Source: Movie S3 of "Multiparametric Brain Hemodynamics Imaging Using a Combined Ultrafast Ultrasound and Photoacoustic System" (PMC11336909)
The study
The authors build a compact head-mountable probe that interleaves ultrafast ultrasound and multispectral photoacoustic imaging, and use it to map blood volume, blood flow and oxygen saturation in the brains of isoflurane-anaesthetised adult Sprague Dawley rats through a cranial window.

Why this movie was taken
It is the photoacoustic part of a hypercapnia test: 2 min baseline, 3 min of 5% CO2 mixed with oxygen, 3 min post-stimulation. It corresponds to Figure 4, a coronal section around Bregma -5.8. No dye is used; oxy- and deoxyhaemoglobin are unmixed from images at 750, 800 and 850 nm. Left: oxygen saturation (SO2), blue 0, white about 0.5, red 1. Right: relative SO2 change (rSO2) per pixel against the mean of the first 10 time points, dark blue 0 to dark red 100%. The label above each panel gives the frame number and CO2 state. There are 147 frames, about 3.3 s apart. Axes carry numbers without units; no scale bar is shown.

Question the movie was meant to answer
Does oxygen saturation in the brain section change when the rat breathes CO2, and if so where and when?

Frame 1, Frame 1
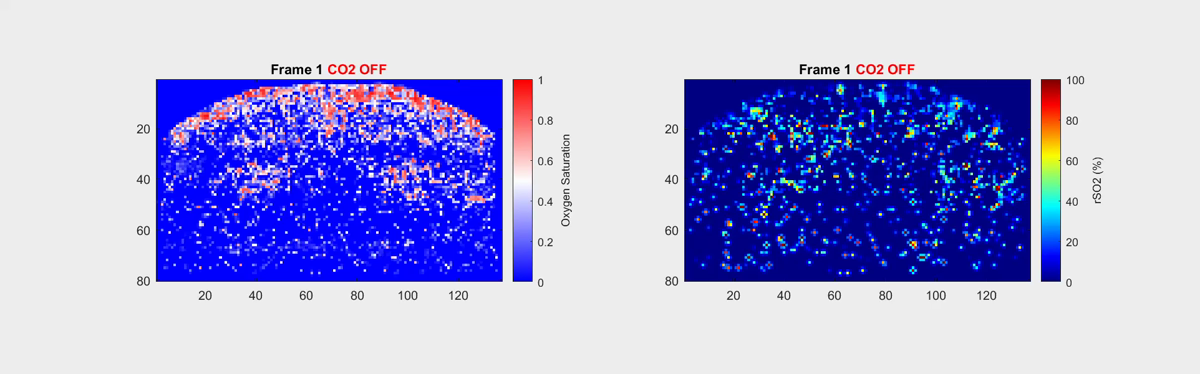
The rat's brain is at rest, before CO2, with haemoglobin in its vessels acting as the natural oxygen reporter. This coronal section through the posterior brain should include cortex, posterior hippocampus and midbrain. Pial arteries on the surface feed penetrating arterioles and capillaries, where tissue takes up oxygen, and veins collect the partly deoxygenated blood. Each pixel's SO2 therefore mixes arterial, capillary and venous blood.

The experiment probes cerebrovascular reactivity. From other work, inhaled CO2 acidifies the fluid around arterioles, their smooth muscle relaxes and flow rises. If neural oxygen consumption stays nearly constant, each volume of blood gives up a smaller fraction of its oxygen, so venous and capillary saturation climb. The oxygen supplied with the CO2 could add to this.

At baseline, the dorsal cortex and its surface vessels form a well-oxygenated arc, mostly above 0.5. Two patchy zones, one deep in each hemisphere, also read above 0.5, probably vessels in or around the hippocampus. The near-zero ventral brain is not anoxic: light fades with depth, so unmixing there is unreliable. Isolated rSO2 specks, many in that same deep tissue, form no coherent regional rise and probably reflect noise around the reference, so no vascular response is evident yet.

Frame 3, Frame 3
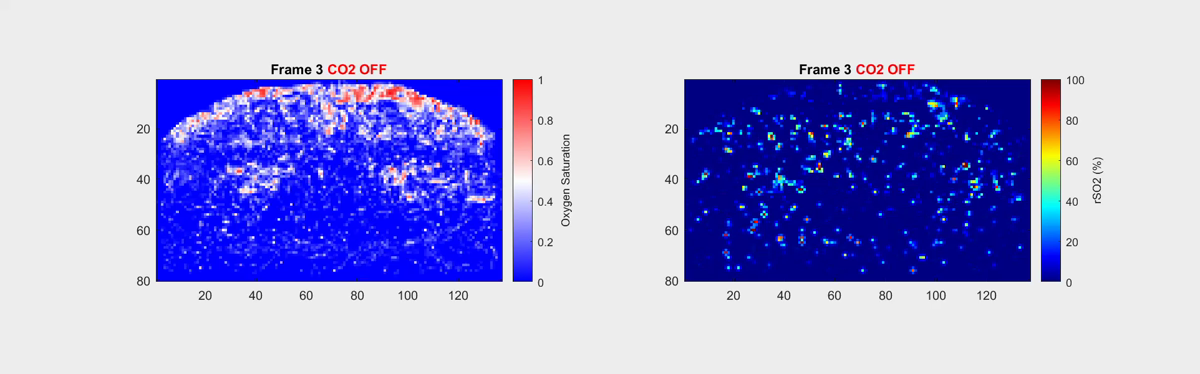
The brain is still at rest without CO2, and these roughly 7 s show no convincing vascular response. The surface vessels and cortex near the midline keep their high SO2, while the lateral cortex slips from well above 0.5 to nearer 0.5. A true fall would mean slightly less flow or more oxygen extraction. However, scattered rSO2 rises fade at all depths, including the ventral tissue where unmixing is unreliable, and many specks dim in place. That pattern points to noise settling, probably through averaging across time points, rather than arterioles constricting together. The rSO2 scale also starts at zero, so it cannot show decreases.

The patchy oxygenated zone deep in each hemisphere stays in place while the specks around it thin out. This supports the earlier reading of real blood-rich structures there, probably hippocampal or neighbouring vessels. A CO2 response would have to stand out as a sustained, spatially connected rise above this flicker.

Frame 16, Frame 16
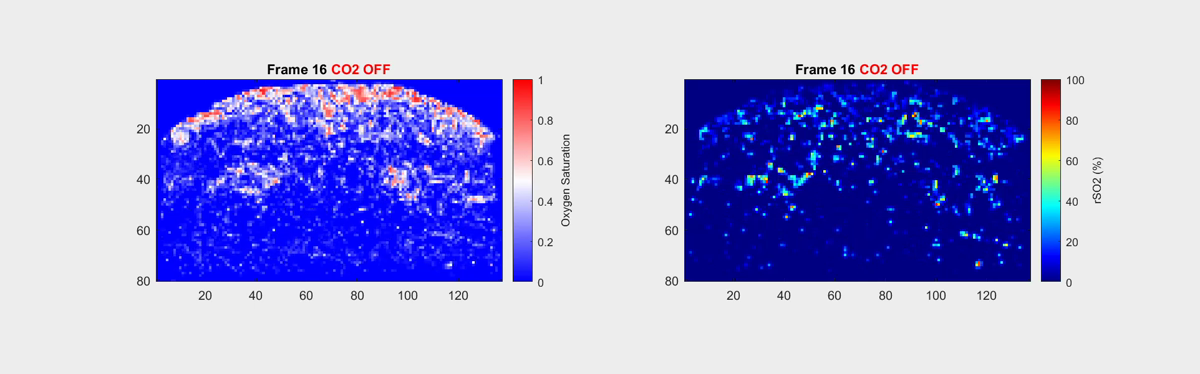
The brain is still breathing gas without added CO2, yet its blood oxygenation is not steady. Over about 43 s, SO2 in the surface vessels, cortex and deep zones first falls together by about a sixth, to its lowest so far some 7 s in. It recovers over the next 17 s, then dips and recovers again by smaller steps. Small rSO2 rises fade, return, weaken and then spread with it. By now they form a faint, patchy band through the dorsal cortex and cluster around the oxygenated zone deep in each hemisphere, while most of the ventral brain stays quiet.

A fall and recovery shared by these blood-rich regions is more than independent pixel noise. Slow vasomotion, a drift in flow or arterial oxygen under isoflurane, or a shift in laser balance could each cause it. The isolated specks need no such cause; their early loss still fits averaging. The early dip also lies within the ten time points that set the reference, so it lowers that reference and exaggerates later rSO2 rises. Any CO2 response must exceed this wandering baseline.

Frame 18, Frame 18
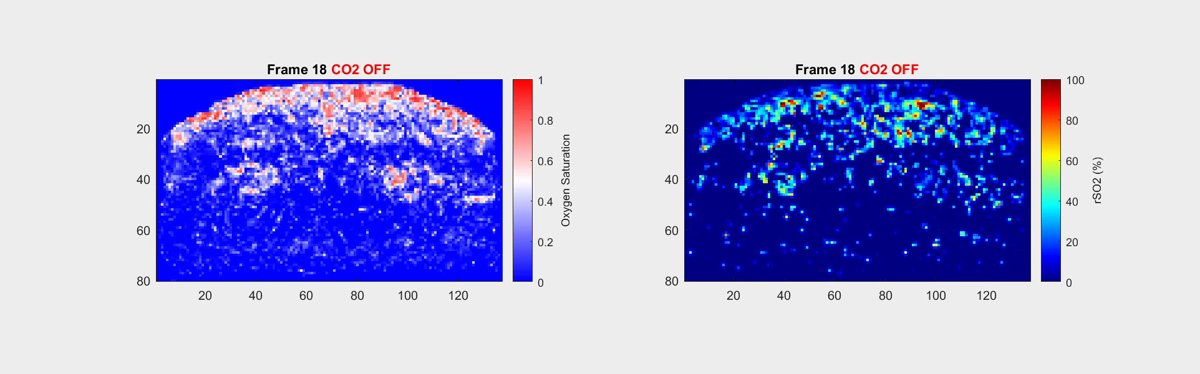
The dorsal cortex now gains oxygen together, although the rat is still not breathing CO2. Over about 7 s, scattered rSO2 rises step up and then join into a connected band across both hemispheres, with patches well above 60%. This time SO2 rises too, mainly in the tissue just beneath the surface arc. The surface vessels change less in relative terms, as expected if they were already near saturation and capillary and venous blood had more room to rise. The deep oxygenated zones strengthen more patchily, while the ventral brain stays quiet.

The shared cortical rise makes independent pixel noise a weaker explanation. A moment of extra flow, from vasomotion, a blood-pressure change or a burst of neural activity under isoflurane, would raise saturation this way. However, the paper's companion blood-volume and blood-flow movies of this test show no matching rise at this point. A rise in arterial oxygen, or a shift in laser energy between wavelengths, therefore deserves at least equal weight. Whether the rise lasts will show if it is a fluctuation or a drift.

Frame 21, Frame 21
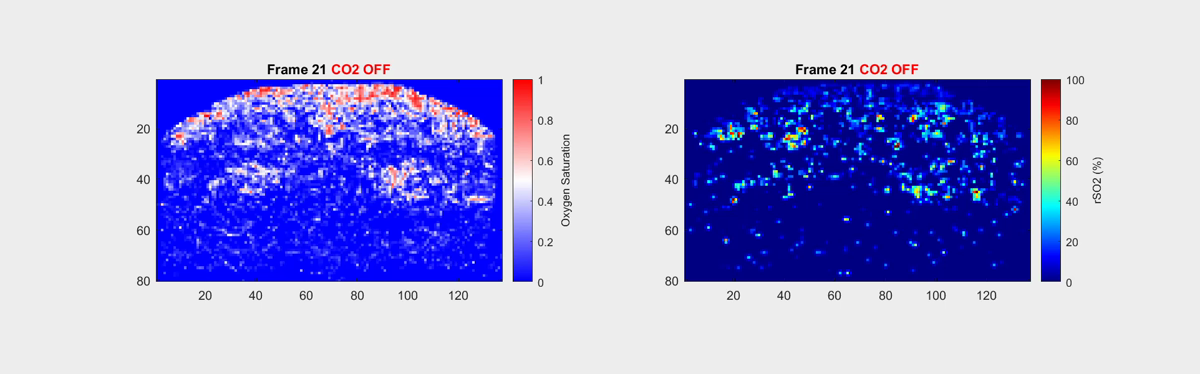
The cortical oxygen rise proves transient: it holds or spreads slightly for about 3 s, then mostly subsides over the next 7 s, still without CO2. SO2 just beneath the surface arc slips back, and the connected rSO2 band breaks into patches, so a fluctuation now fits better than a steady drift. Slow vasomotion or a passing blood-pressure change under isoflurane could do this, but the companion volume and flow movies stay level, and a single swing does not establish a rhythm. A brief shift in arterial oxygen or laser energy remains at least as possible.

The fall is uneven. Superficial cortex loses most of its rise, while clusters deeper in the cortex and around the deep oxygenated zones persist, and a few strengthen. Downstream capillary and venous blood may clear later, but low starting SO2 also magnifies small changes in these pixels, so the depth difference is not secure evidence of a delay. A CO2 response should outlast this swing of roughly 15 s.

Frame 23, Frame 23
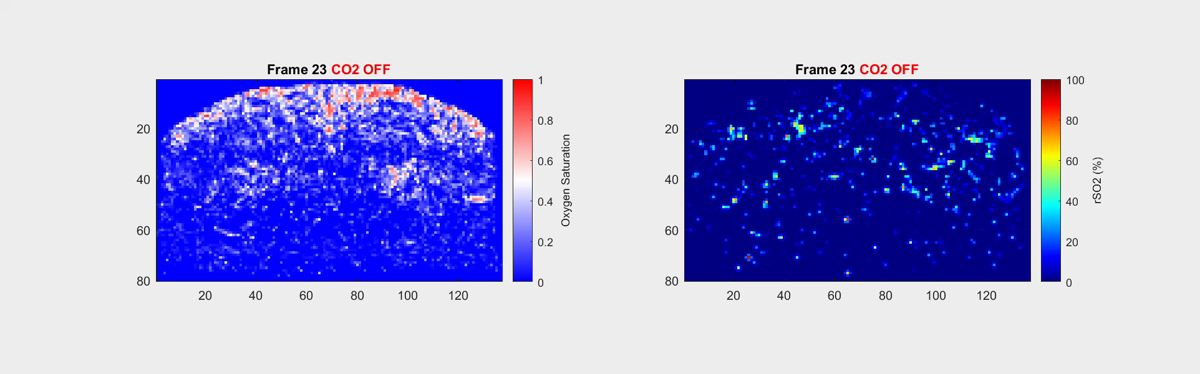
The brain's transient oxygen rise finishes subsiding, still without CO2, and now the deeper tissue gives up its gain too. Most of the remaining cortical rSO2 rise disappears in the first 3 s and the rest thins more slowly, while the cluster by the deep oxygenated zone breaks into small fragments. One deep cortical cluster strengthens briefly before fading, so clearance is not uniform. The deeper clusters do outlast the superficial rise, but only by a few seconds, which still does not establish a downstream venous delay.

SO2 falls along the lateral surface arc and in both deep zones, more clearly than a return of the capillary bed alone would require. Flow may have slipped slightly relative to oxygen use, or arterial saturation or laser balance may have shifted; rSO2 would hide any dip below reference. Isolated ventral specks persist or brighten meanwhile, supporting their reading as noise. The whole swing lasted nearer 20 s than 15 s.

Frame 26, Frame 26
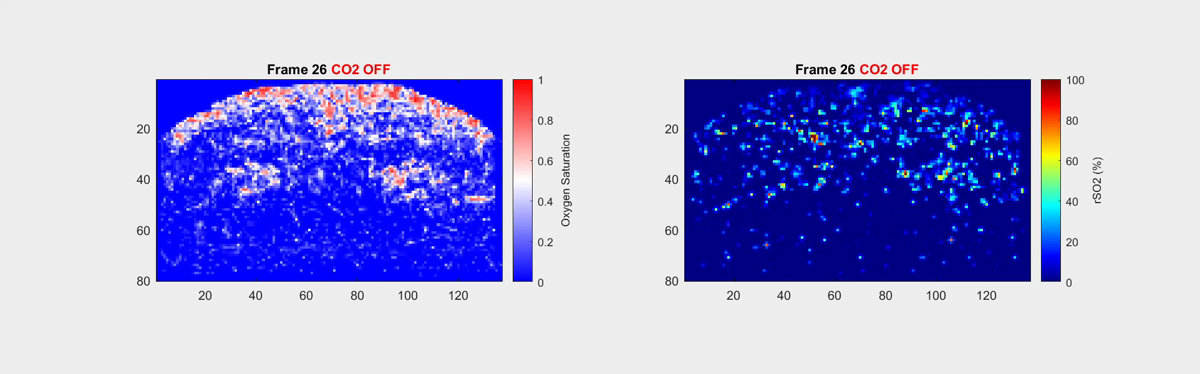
The brain's oxygenation swings upward again, still without added CO2. It stays low for about 3 s, then rises in two steps over the next 7 s. rSO2 patches spread through cortex in both hemispheres and regroup around the deep oxygenated zones, without yet matching the earlier connected band. SO2 regains its loss in the lateral surface arc and strengthens in both deep zones.

A second rise some 25 s after the first makes recurring slow waves more plausible, though two rises do not fix a period. Cortex, deep zones and surface vessels rise nearly together, which favours a shared cause over local neural activity. That could be a blood-pressure wave, but flow and volume in the companion movies again show no clear partner, so shared arterial-oxygen or laser shifts fit at least as well. A modest superficial midline rise may include draining venous blood. The strongest cortical cluster is not the one that faded, so individual hotspots are poor guides to particular vessels. Ventral brain stays quiet apart from isolated specks.

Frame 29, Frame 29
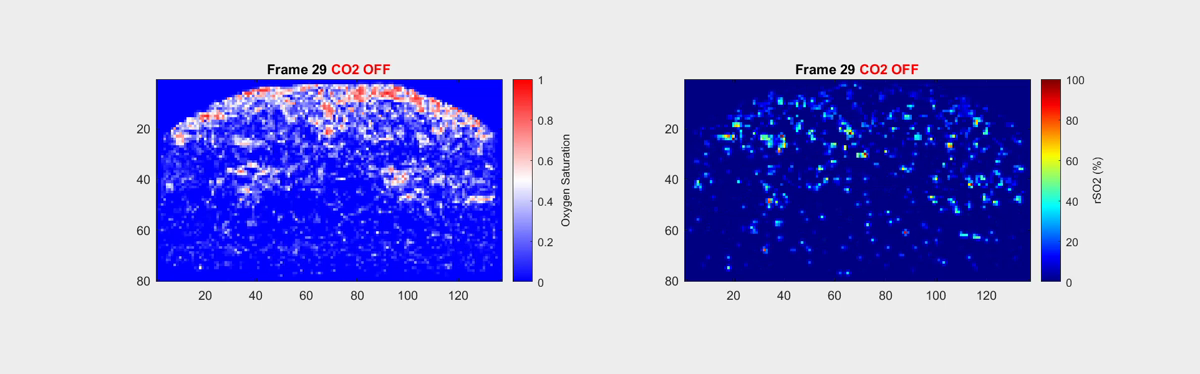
The brain's second spontaneous oxygen rise subsides, still without added CO2. The gain holds for about 3 s, with some patches strengthening, then drops sharply over the next 3 s and thins more slowly. rSO2 patches disappear from much of the cortex and around the deep oxygenated zones. SO2 also slips in the lateral surface arc and both deep zones, while the midline vessels stay well oxygenated.

Two peaks roughly 25 s apart make recurrence more plausible. That is slower than the vasomotion near 0.1 Hz reported in anaesthetised rats (PMC12715225), and in another rat study oscillations near 0.2 Hz were negligible during long isoflurane anaesthesia (PMC9998505). Sampling every 3.3 s could also make faster pressure or breathing rhythms look slow, so the cause stays open. The fall is again uneven: a few clusters in one hemisphere's lateral cortex strengthen as the rest fades. Local flow differences could do this, but so could noise in low-SO2 pixels, and isolated ventral specks also persist or brighten.

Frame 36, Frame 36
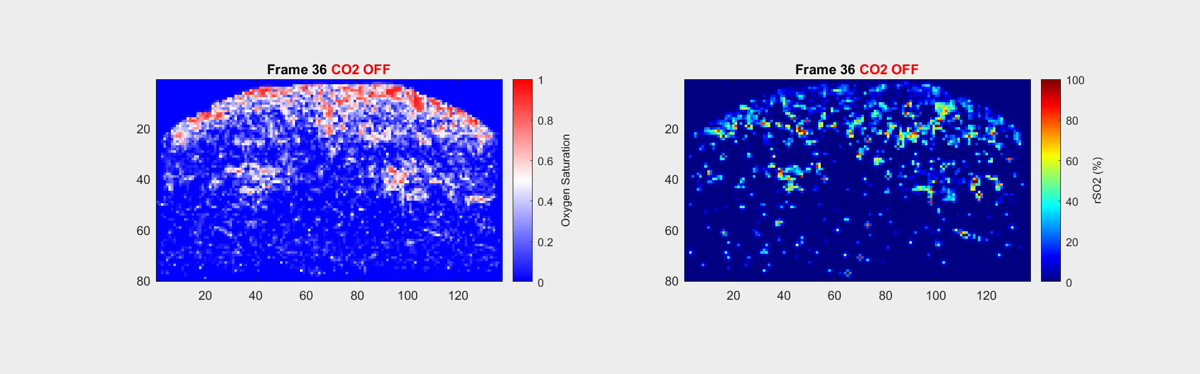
The brain begins a third spontaneous oxygen rise just before CO2 is due, at the end of the 2 min baseline. For about 17 s oxygenation stays low while rSO2 patches rearrange, then cortical patches strengthen and connect over the last 7 s. SO2 also climbs in the lateral surface arc and the deep zones. As in the earlier swings, the companion blood-volume and flow movies do not rise with it, so extra flow is not an established cause. Some 33 s separate this rise from the second, against about 25 s before, so the swings recur but not with a fixed period.

One focus differs from earlier hotspots: in one hemisphere's superficial cortex, a compact SO2 rise appears about 7 s before the end and grows into a connected rSO2 patch. A pial or penetrating vessel may be gaining oxygen, though a slight shift of the brain under the probe could also move a vessel into those pixels. With CO2 still off, any response will start from an already raised baseline, so its onset will be harder to judge.

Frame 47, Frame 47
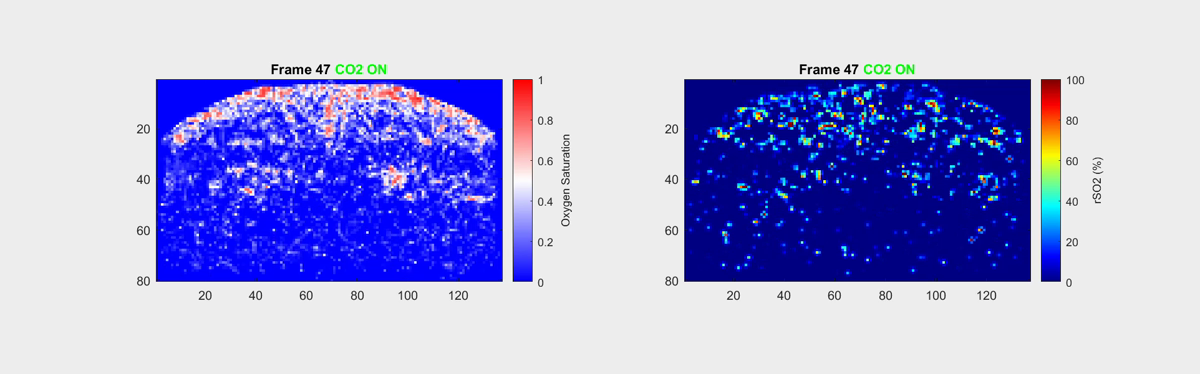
The cortex and deep oxygenated zones gain oxygen more strongly than in any earlier swing as CO2 comes on, but they do not hold it. Within about 7 s, rSO2 forms a connected band across both hemispheres, with some superficial foci reaching the top of the scale, and both deep zones rise too. SO2 climbs beneath the surface arc. The gain stays high for about 17 s, then mostly breaks up over the next 13 s although CO2 remains on. Lateral cortex fades before some patches near the midline, and SO2 falls below its starting level along the lateral arc and deep zones.

The rise began before the switch, so it is probably mainly a third spontaneous swing. Its fall does not mean that the vessels have yet to respond. In the companion movie of the same test, cortical blood volume starts to climb about 10 s after CO2 arrives and is up by roughly a quarter by now, while SO2 is in a trough. In mice, arterioles dilate about 6 s after a strong CO2 pulse (PMC11369082). Dilation has therefore probably begun, and the oxygen signal does not follow it here. Matching foci in both hemispheres weaken my suggestion of a local vessel or brain shift.

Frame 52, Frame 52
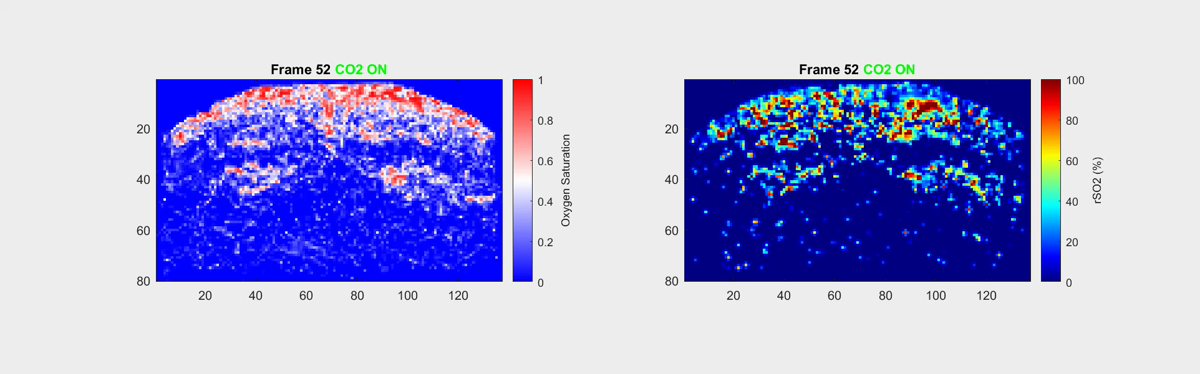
The cortex and deep oxygenated zones now gain oxygen steeply, roughly 50 s into CO2, the clearest sign yet of a vascular response. Oxygenation first slips a little further and stays low for about 7 s. It then climbs at each step over the last 10 s, until rSO2 patches merge across both cortices and broad foci reach the top of the scale. SO2 rises with it in the surface arc and the tissue beneath. Arterioles have probably dilated as CO2 built up in arterial blood, pushing flow ahead of oxygen use, although a fourth spontaneous swing riding on that effect remains possible until the gain is seen to last.

The deep zones fill in as curved bands in both hemispheres, strengthening their reading as hippocampal or neighbouring vessels. A quiet strip separates them from cortex, perhaps sparsely vascularised white matter, or simply too little haemoglobin signal. Ventral brain keeps only isolated specks, which says little about its flow.

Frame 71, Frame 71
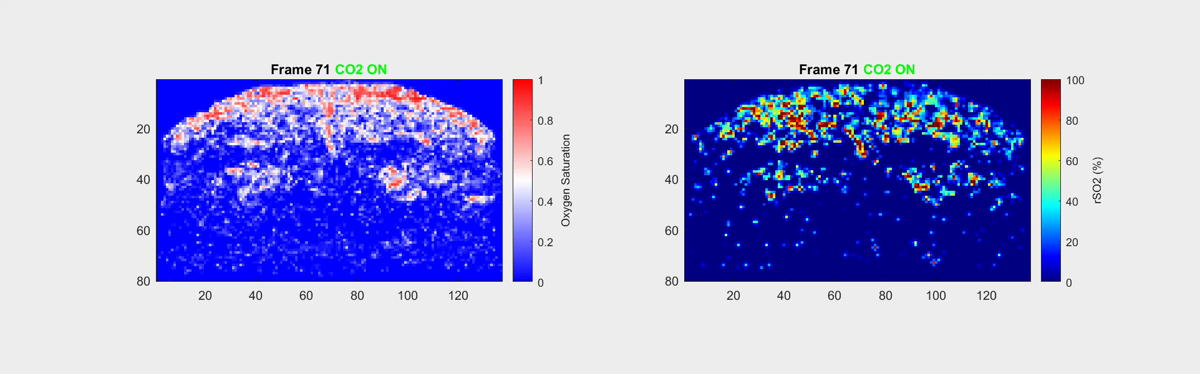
The cortex and deep oxygenated zones now swing around a higher oxygen level, which fits CO2 vasodilation better than a spontaneous wave alone. The gain seen at the last note grows for about 10 s, then recedes over the next 20 s. Even at that low point, rSO2 patches still span both cortices and the deep zones, unlike the nearly cleared troughs before CO2. A second rise then builds to the strongest yet, about 100 s into CO2: broad superficial cortex reaches the top of the rSO2 scale, and SO2 climbs in the surface arc and deep zones. Much of it is lost within 10 s.

So the response is a raised floor with larger swings, not a plateau. Dilation explains the floor better than the swings: over the same interval the companion movie shows cortical blood volume climbing almost smoothly, without matching falls. In other rats, 5% CO2 stopped vasomotion near 0.2 Hz (PMC9998505). Shared arterial-oxygen or laser shifts are therefore strong candidates for the swings. A narrow structure below the midline also gains oxygen and outlasts much of the cortical fall. The flow movie has a large midline vessel carrying blood toward the surface at a similar depth, so it is probably a draining vein, though one cycle cannot establish a delay.

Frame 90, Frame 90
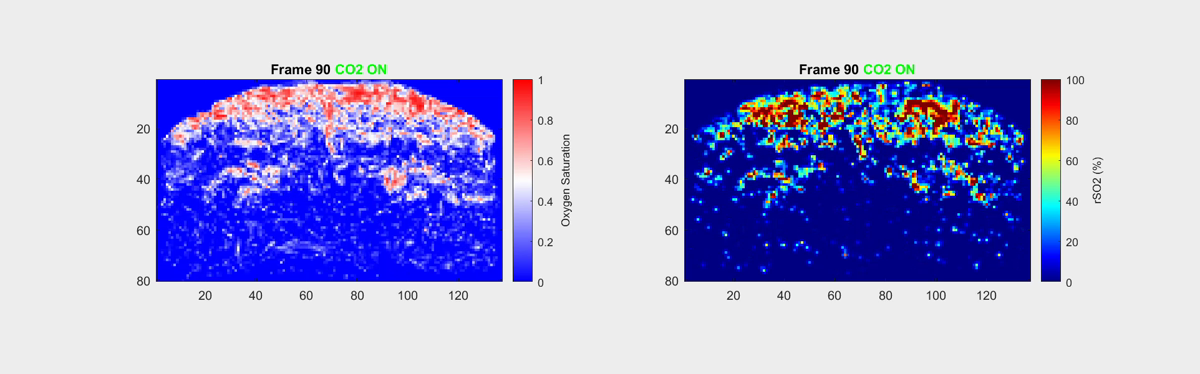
The cortex now holds its raised oxygen through nearly all the remaining CO2 period, the strongest evidence so far of lasting hypercapnic vasodilation. From the last trough, oxygenation builds over about 30 s to a broad peak, roughly 145 s into CO2, with SO2 high along the surface arc and rSO2 at the top of its scale across much of both cortices. It stays high for about 20 s with one shallow sag, dips, then largely recovers. Two superficial foci, one in each hemisphere, remain strongly raised even through the dip, so dilated arterioles there may keep flow well ahead of oxygen use. Local vessel density or low baseline SO2 could also make them stand out, and oxygen in the gas may contribute.

The deep zones fill at the peak, thin to narrow streaks in the dip and regain under half of their lost rSO2, against nearly all in the cortex; lateral cortex lies between. Their SO2, however, recovers along with cortex, so the regional difference is weak. The narrow midline structure stays raised throughout. That still suits a draining vein, but weakens my hint of a delayed fall.

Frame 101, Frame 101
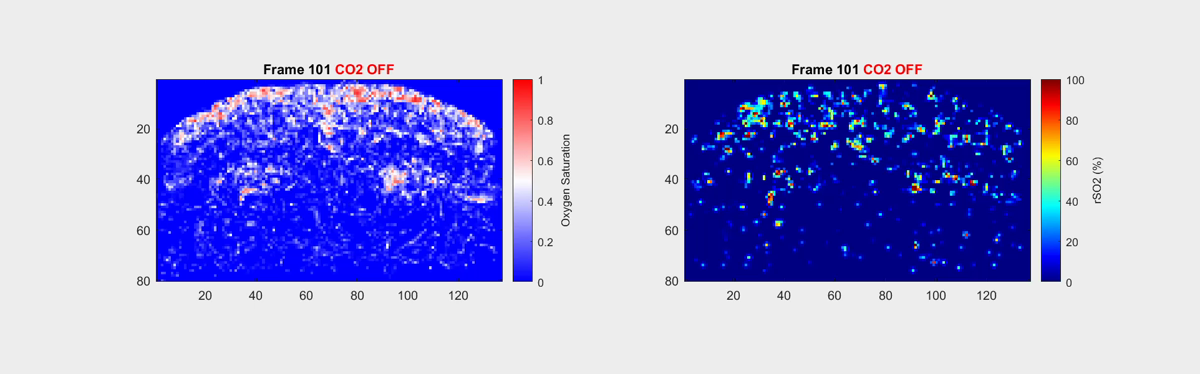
The brain loses most of its raised oxygen about half a minute after CO2 stops, partly as expected if its arterioles regain tone. The cortex and deep zones stay oxygenated for the first 17-20 s, with a small dip and recovery, then lose part of their gain over about 7 s and nearly all the rest over the next 7 s. SO2 retreats to the surface arc and the deep zones' cores, leaving rSO2 fragments.

CO2 probably had to clear from the gas line, lungs, blood and tissue before pH around the arterioles recovered and flow fell back toward oxygen use. Loss of any extra inspired oxygen could contribute. The final step is too abrupt for that alone: in the companion movie, cortical blood volume starts down in the same half minute but still keeps about half of its gain. A trough like the earlier swings has probably added to the fall, so it does not show that dilation has ended, although SO2 now lies below every trough during the established response.

The superficial foci break up rather than persist, so they are not fixed sites of lasting dilation. The midline structure falls in the same final step but keeps about half of its raised rSO2, more than cortex, which again hints at slower venous clearance without proving it.

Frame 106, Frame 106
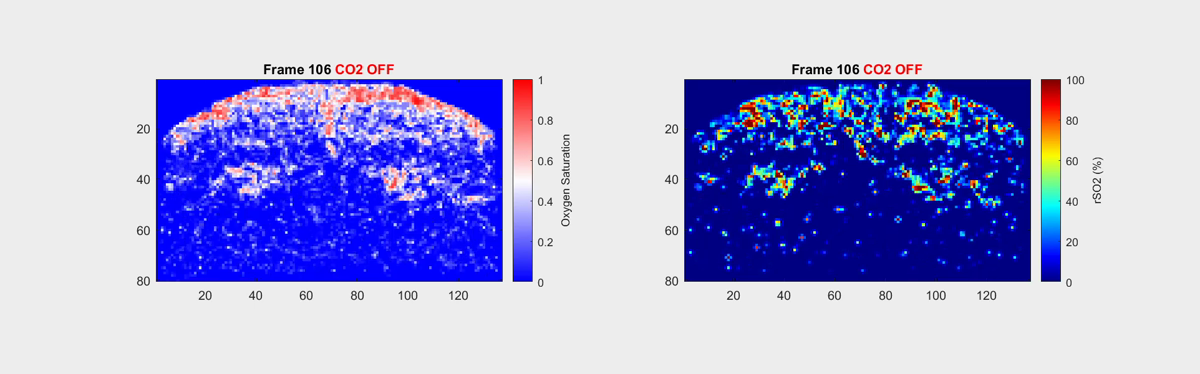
The cortex and deep oxygenated zones regain much of their lost oxygen although CO2 stays off, so recovery from hypercapnia is not a smooth decline. Oxygenation slips slightly for about 3 s, then climbs at each step over the next 13 s, fastest toward the end. rSO2 fragments join across both cortices, with superficial foci reaching the top of the scale, and SO2 rises along the surface arc and in the tissue beneath.

Renewed dilation is an unlikely cause, because cortical blood volume in the companion movie keeps falling through this rebound, from a little over half above baseline to about a third. Some dilation evidently remains and may hold the level up, but the upswing itself looks like another of the slow swings seen before CO2. A shared arterial-oxygen or laser shift would fit it. Later troughs must show where the floor lies. The narrow midline structure and deep zones rise alongside cortex, giving no clear downstream delay, while the ventral brain keeps only isolated specks.

